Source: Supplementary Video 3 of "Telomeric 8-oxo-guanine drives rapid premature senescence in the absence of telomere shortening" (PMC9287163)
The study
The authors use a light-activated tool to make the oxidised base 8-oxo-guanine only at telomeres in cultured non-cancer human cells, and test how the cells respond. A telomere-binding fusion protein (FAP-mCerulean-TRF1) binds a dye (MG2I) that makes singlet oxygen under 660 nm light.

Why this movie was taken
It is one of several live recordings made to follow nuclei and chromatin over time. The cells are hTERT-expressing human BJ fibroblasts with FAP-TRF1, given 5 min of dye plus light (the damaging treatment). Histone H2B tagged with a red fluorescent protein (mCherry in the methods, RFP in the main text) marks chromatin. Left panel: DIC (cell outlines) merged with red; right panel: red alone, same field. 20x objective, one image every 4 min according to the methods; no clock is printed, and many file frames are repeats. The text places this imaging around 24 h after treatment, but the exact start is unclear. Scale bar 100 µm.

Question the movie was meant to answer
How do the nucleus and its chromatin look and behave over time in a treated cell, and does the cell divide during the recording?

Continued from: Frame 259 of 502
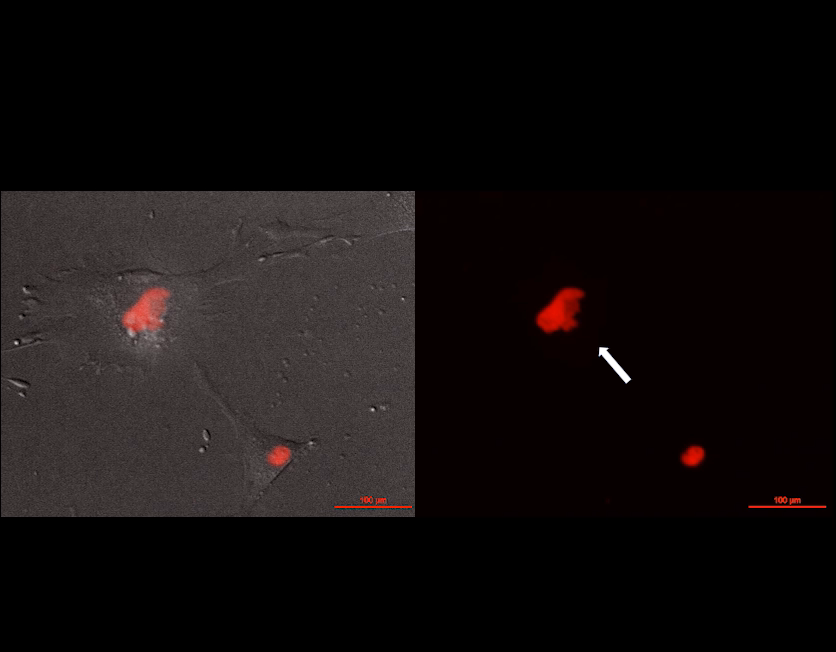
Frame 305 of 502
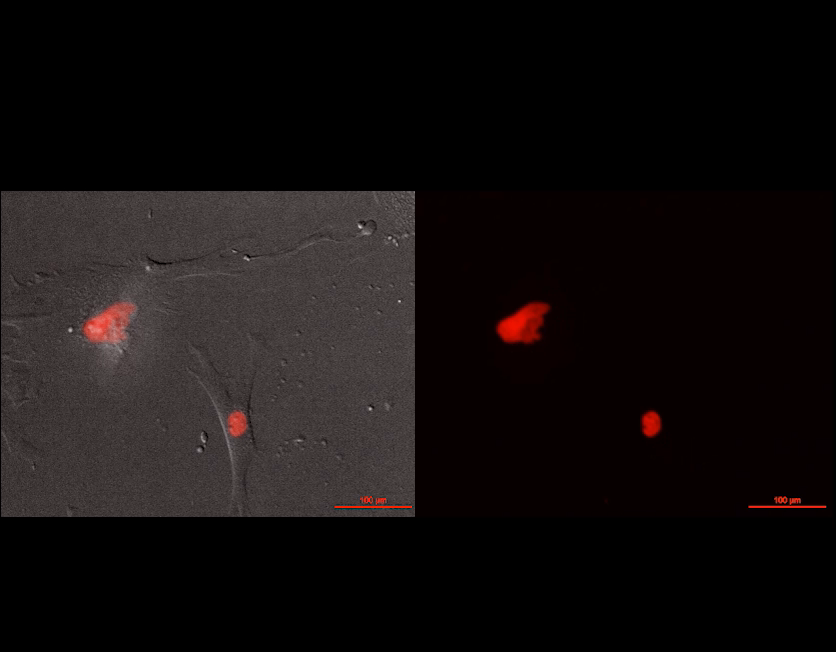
The large fibroblast is relocating its nucleus while remaining in interphase. The nucleus moves about 50 µm away from the approaching smaller cell, slowly at first with the largest step at the end, and tilts as it goes. Granular cytoplasm travels with it and partly closes around it, while the long process stretching the other way stays extended. This suggests cytoskeletal forces moving the cell's centre within an anchored body, perhaps the start of slow migration. The notched margin changes in detail, with short lobes sharpening and softening, but every lobe stays joined to the nucleus. That supports a persistently folded or lobed envelope and not chromosome condensation.

The smaller cell advances roughly 65 µm, mostly early, then slows as its leading process splits into two branches, probably competing protrusions testing direction. Its nucleus turns along the cell axis, becoming a smoother oval with dark H2B-poor spots, probably nucleoli, consistent with interphase. Neither cell divides.

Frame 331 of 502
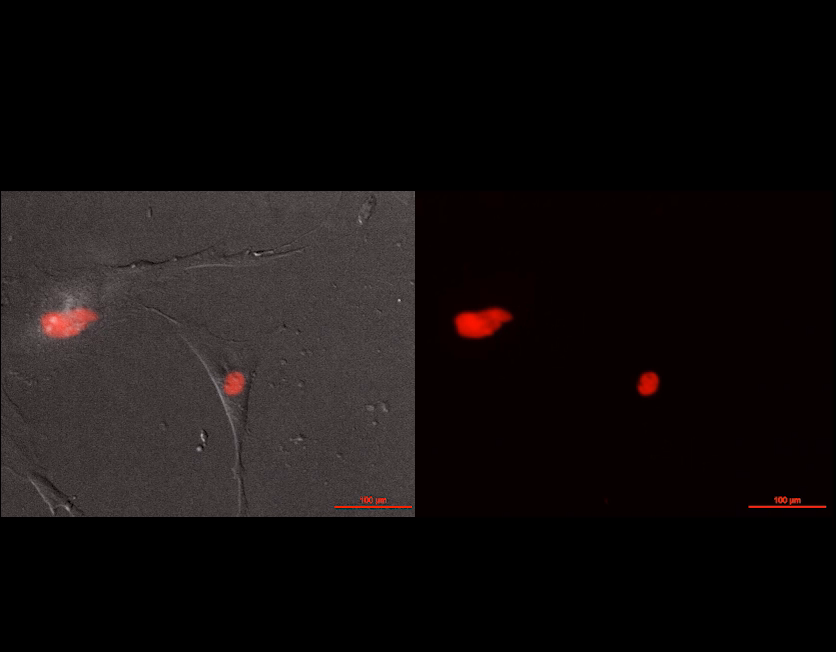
The large fibroblast is now migrating rather than only recentring its nucleus, and it remains in interphase. Its nucleus travels about 55 µm farther away from the smaller cell and levels out. The long process behind draws in by roughly 70 µm, mostly in one abrupt early step, and leaves a bulb-like remnant beyond its tip. Rear adhesions probably released under actomyosin tension.

The jagged lobes on the nuclear margin join around an H2B-poor gap, which then largely fills in. Softer focus smooths the edge, but this again fits a pliable, folded envelope reshaped during movement; there is no chromosome condensation. Granular cytoplasm shifts to the nucleus's other flank, so this organelle-rich region is mobile too.

The smaller cell extends one branch about 85 µm toward the large cell, mostly early, as its other branch shortens. Its nucleus follows by about 50 µm, faster late, which suggests one front won and then pulled the body forward. Neither cell divides.

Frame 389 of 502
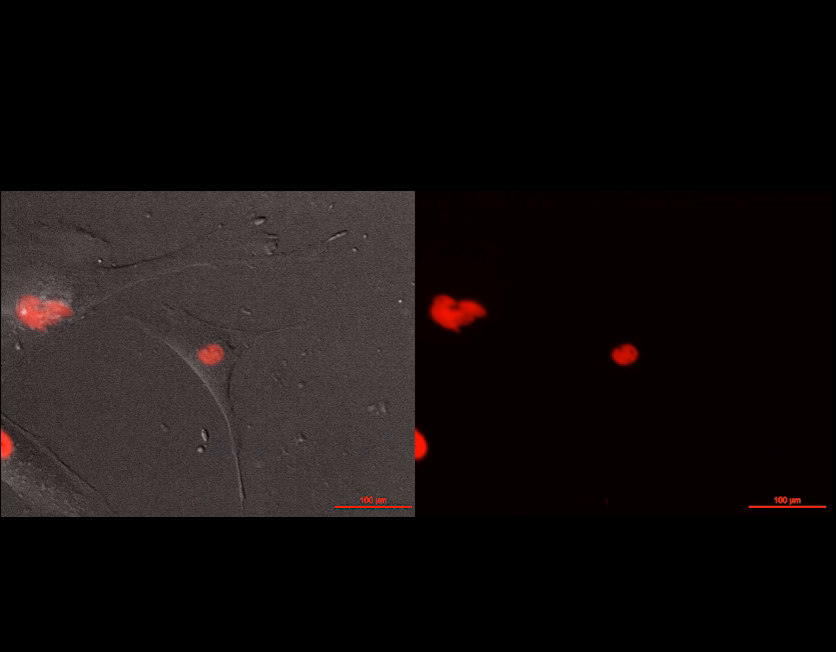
The large fibroblast keeps migrating in interphase, its nucleus moving about 35 µm farther in the same direction. A notch opens early on the flank where granular cytoplasm now sits, deepens, then is partly enclosed by a hooked lobe. This is the flank opposite the one that carried the jagged lobes, so it is probably a new fold and not the old gap reopening; the old flank keeps only a dim zone and grows a small spur that stays joined. Organelles and cytoskeleton pressing on a pliable envelope probably explain the notch, which has formed on the side the granular mass moved to, and pulling could explain the spur. There is no chromosome condensation.

Ruffles rise from the large cell's far side while its rear process slims and draws in. The bulb I called a remnant is linked to that process by a thin strand, then stretches and follows it inward, so it was probably still tethered.

The smaller cell follows, its nucleus advancing about 45 µm. Its leading process comes close to or touches the large cell, then fades back as the cell broadens into a triangle, perhaps rebalancing protrusions after contact. Another spread cell enters, its bright nucleus arriving behind a broad sheet; its identity is unclear. No cell divides.

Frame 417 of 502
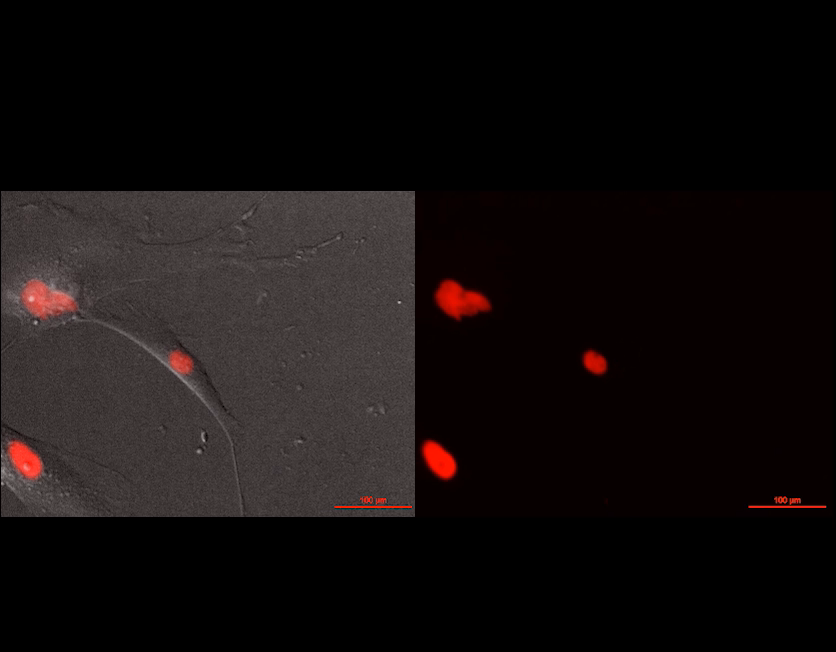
The smaller cell commits to one front, moving toward the large fibroblast. Its process extends again early, reaching or overlapping the large cell's edge beside the nucleus, and stays there while the side branches withdraw and the triangular body narrows to a spindle. The nucleus follows by about 40 µm and turns along the new axis, probably drawn forward by actomyosin tension. The earlier fading after contact was therefore not lasting repulsion.

The large fibroblast remains in interphase. Its nucleus drifts roughly 15 µm, the notch softens late, and the spur persists, still joined. Ruffles keep travelling along its long process, whose tip shortens and then reaches out again, so calling it simply a retracting rear was too strong.

The newcomer's nucleus moves fully into view, about 60 µm long by the bar, smooth and bright, with a small H2B-poor spot, probably a nucleolus. It is probably not the third fibroblast returning: it enters from the opposite side of the field, its nucleus covers about a quarter less area, and it has no tip knob. No cell condenses its chromosomes or divides.

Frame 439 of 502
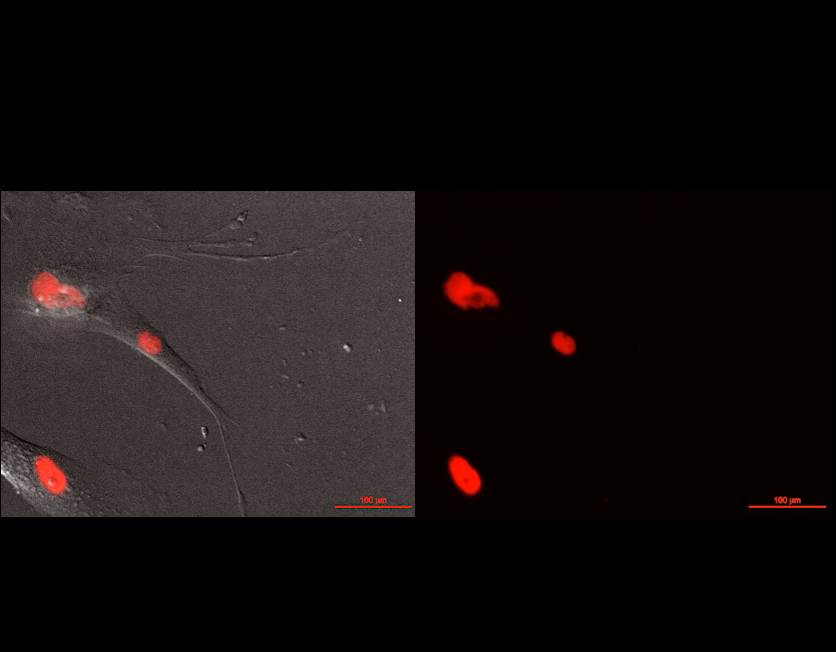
The large fibroblast is still in interphase while its pliable nucleus is reshaped again. The crease between its round lobe and tapered lobe sharpens, and an H2B-poor patch opens within the tapered lobe, with chromatin continuing around it. Granular cytoplasm is concentrated over that lobe, so organelles and cytoskeleton are probably denting or folding the envelope there, though a large nucleolus or true hole cannot be excluded. Both lobes move together by about 15 µm, still joined and uncondensed. Ruffles on its long process settle into thinner, straighter ridges.

The smaller cell advances under or over the large cell's edge. Its front widens while its nucleus follows by about 45 µm, faster late, and its thin tail comes along, consistent with sustained traction and rear contraction. Its nucleus becomes slightly indented.

The newcomer migrates inward too, its nucleus moving about 40 µm with a shallow waist and the same nucleolus-like spot, which comes and goes with focus. No cell divides.

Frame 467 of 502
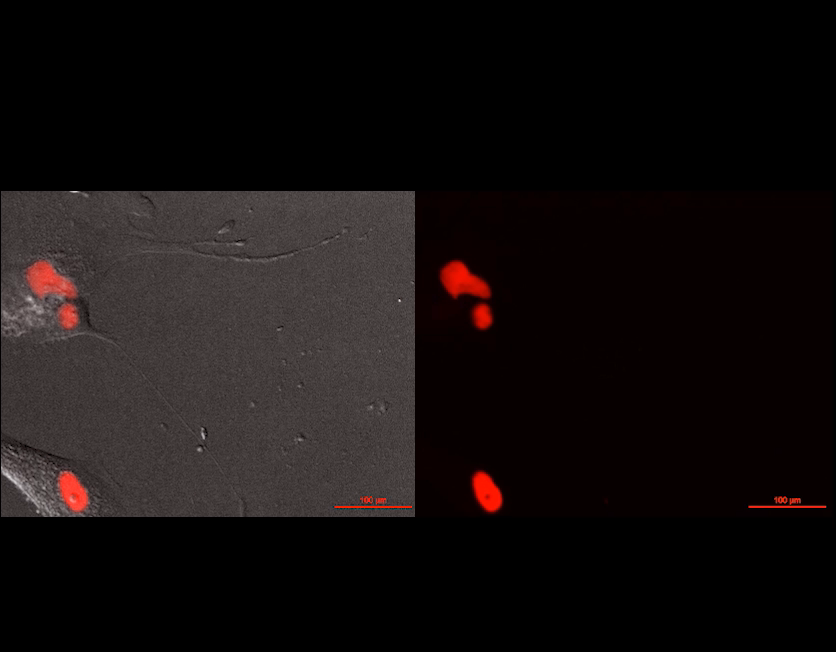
The smaller cell makes its longest sustained run yet. Its nucleus travels about 110 µm toward and along the large fibroblast at a fairly steady pace, while its body draws in behind it and leaves a long, thin retraction fibre. Front traction coupled to rear contraction would explain this. Its nucleus ends close beside the large one but separate from it, with a more indented outline, probably squeezed by crowding or its own cytoskeleton.

The large fibroblast remains in interphase. The chromatin rim below its H2B-poor patch fades early, turning the patch into an open notch under a curved arm. This favours a folded or indented envelope over the large nucleolus I left open. Granular cytoplasm that had lain over this lobe now sits in the notch under the arm and stays there, so organelles pressing into the envelope remain a good explanation, although they could simply be filling a space that opened for another reason. The two cells overlap here, so some of the granules may be the smaller cell's. The lobes stay joined.

The newcomer's nucleus advances roughly 30 µm, its nucleolus-like spot intact. No cell condenses its chromosomes or divides.

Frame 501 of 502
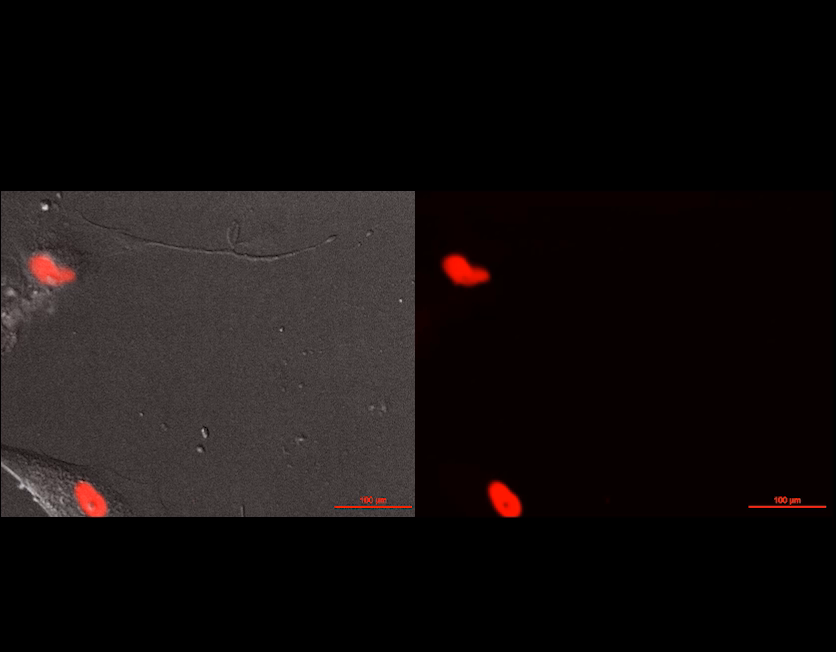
The large fibroblast reaches the end of the recording with a single, smooth-edged nucleus, but that nucleus draws in. The open notch narrows and fills midway, leaving a shallow crease between the round and tapered lobes, while the projected nuclear area falls by about 15% and H2B in the round lobe brightens until the display saturates. The other nuclei in view do not brighten, so this is local to the cell. With only a 10 µm shift and no rounding of the visible cell body, thickening of a nucleus that is no longer spread flat is the likeliest cause; real chromatin compaction cannot be excluded, but there are no separate chromosomes and no plate. The notch closes as the smaller cell's nucleus moves away, so easing pressure may contribute, but it formed before that cell's nucleus arrived; a pliable, folded envelope remains the best reading. The cell's long process thins to one main strand.

The smaller cell carries on past its neighbour. Its nucleus travels roughly 75 µm, fastest at first, changing from indented to two-lobed, and leaves view undivided; its retraction fibre persists until about mid-interval, then fades. The newcomer's nucleus advances about 25 µm, its nucleolus-like spot intact.

No cell divided in view. This is consistent with arrest, including senescence, but no-division in one field, without an untreated control or p53/p21 readout here, cannot establish it or its cause.

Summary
Telomere-bound TRF1 carries the singlet-oxygen source to chromosome ends, where 8-oxo-guanine could disturb replication and trigger p53/p21 arrest. H2B shows only the downstream nuclear outcome. The file holds 201 distinct images. At the stated 4 min, or the 5 min printed on the companion recordings, that is about 13–17 h if none were cut. Sizes are by the printed bar, which probably reads too large; ratios are safer.

The large, flat fibroblast starts in interphase with a tapered, folded nucleus about 75 µm long (frame 1). Its cytoplasm ruffles, contracts and respreads. One nuclear margin gains a short H2B-labelled knob (101–117), then several (139–195), and a beaded finger curls out and merges back (231–256). The cell moves its nucleus and draws in a long process (259–389), probably by actomyosin contraction and adhesion release. A gap on one flank fills (309–331), a notch opens on the other (334–389) and softens by 417; then an H2B-poor patch opens into a notch (431–467) and closes as the nucleus shrinks in outline and brightens (467–501).

A compact neighbour with a two-lobed nucleus repeatedly rounds and spreads, leaving by 195. A third large-nucleated cell leaves by 155. The small cell first seen at its edge stays, migrates past the large one and exits by 501. A newcomer, probably a different cell from the third, moves inward. No separate chromosomes become visible.

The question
The movie answers partly. The large cell does not divide during the recording: its nucleus remains single, with no metaphase plate or cleavage (frames 1, 95, 155, 331, 501). In the companion recording of a normal mitosis, rounding to cleavage takes well under an hour but spans several images, so a division would not have been missed. Its nucleus is irregular throughout and reshapes reversibly, and no chromatin clearly detaches. Its late brightening is more likely thickening than condensation, but the recording ends there. Neighbours also do not divide while visible; the small cell keeps one nucleus from about 71 until it exits. Permanent arrest, senescence, or telomere damage as the cause cannot be established: 13–17 h may be shorter than one fibroblast cycle, the companion recordings are all of treated cells, and there are no senescence or damage markers.

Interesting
1. The large nucleus makes joined buds, lobes and notches without mitosis, at the margin both of the authors' arrows face (139–195, 231–256) and later on either flank. Its dim zone holds about 60% of the H2B signal of the rest; in other cells blebs also hold less DNA than the nuclear body (PMC11883270). I am confident of the reshaping, less that these are true blebs rather than folds. Confocal imaging with lamin B1 and an envelope-rupture reporter, plus actomyosin inhibition, would test it.

2. The compact neighbour's two unequal H2B lobes travel together through repeated contractions (67–155). They could be a constricted nucleus, two touching nuclei after failed cytokinesis, or nuclei joined by a bridge. Confidence in any one is low. Three-dimensional lamin imaging, DNA content and recording from before treatment would distinguish them.

3. A dim H2B-positive rounded body drifts across the field (91–104), settles by the large cell (111), slides over its nucleus (126–151) and vanishes between images (196–199). It is very probably a separate, loosely attached cell and not expelled chromatin; whether it is dying is open. Z-stacks, a membrane dye and a viability dye would test this.

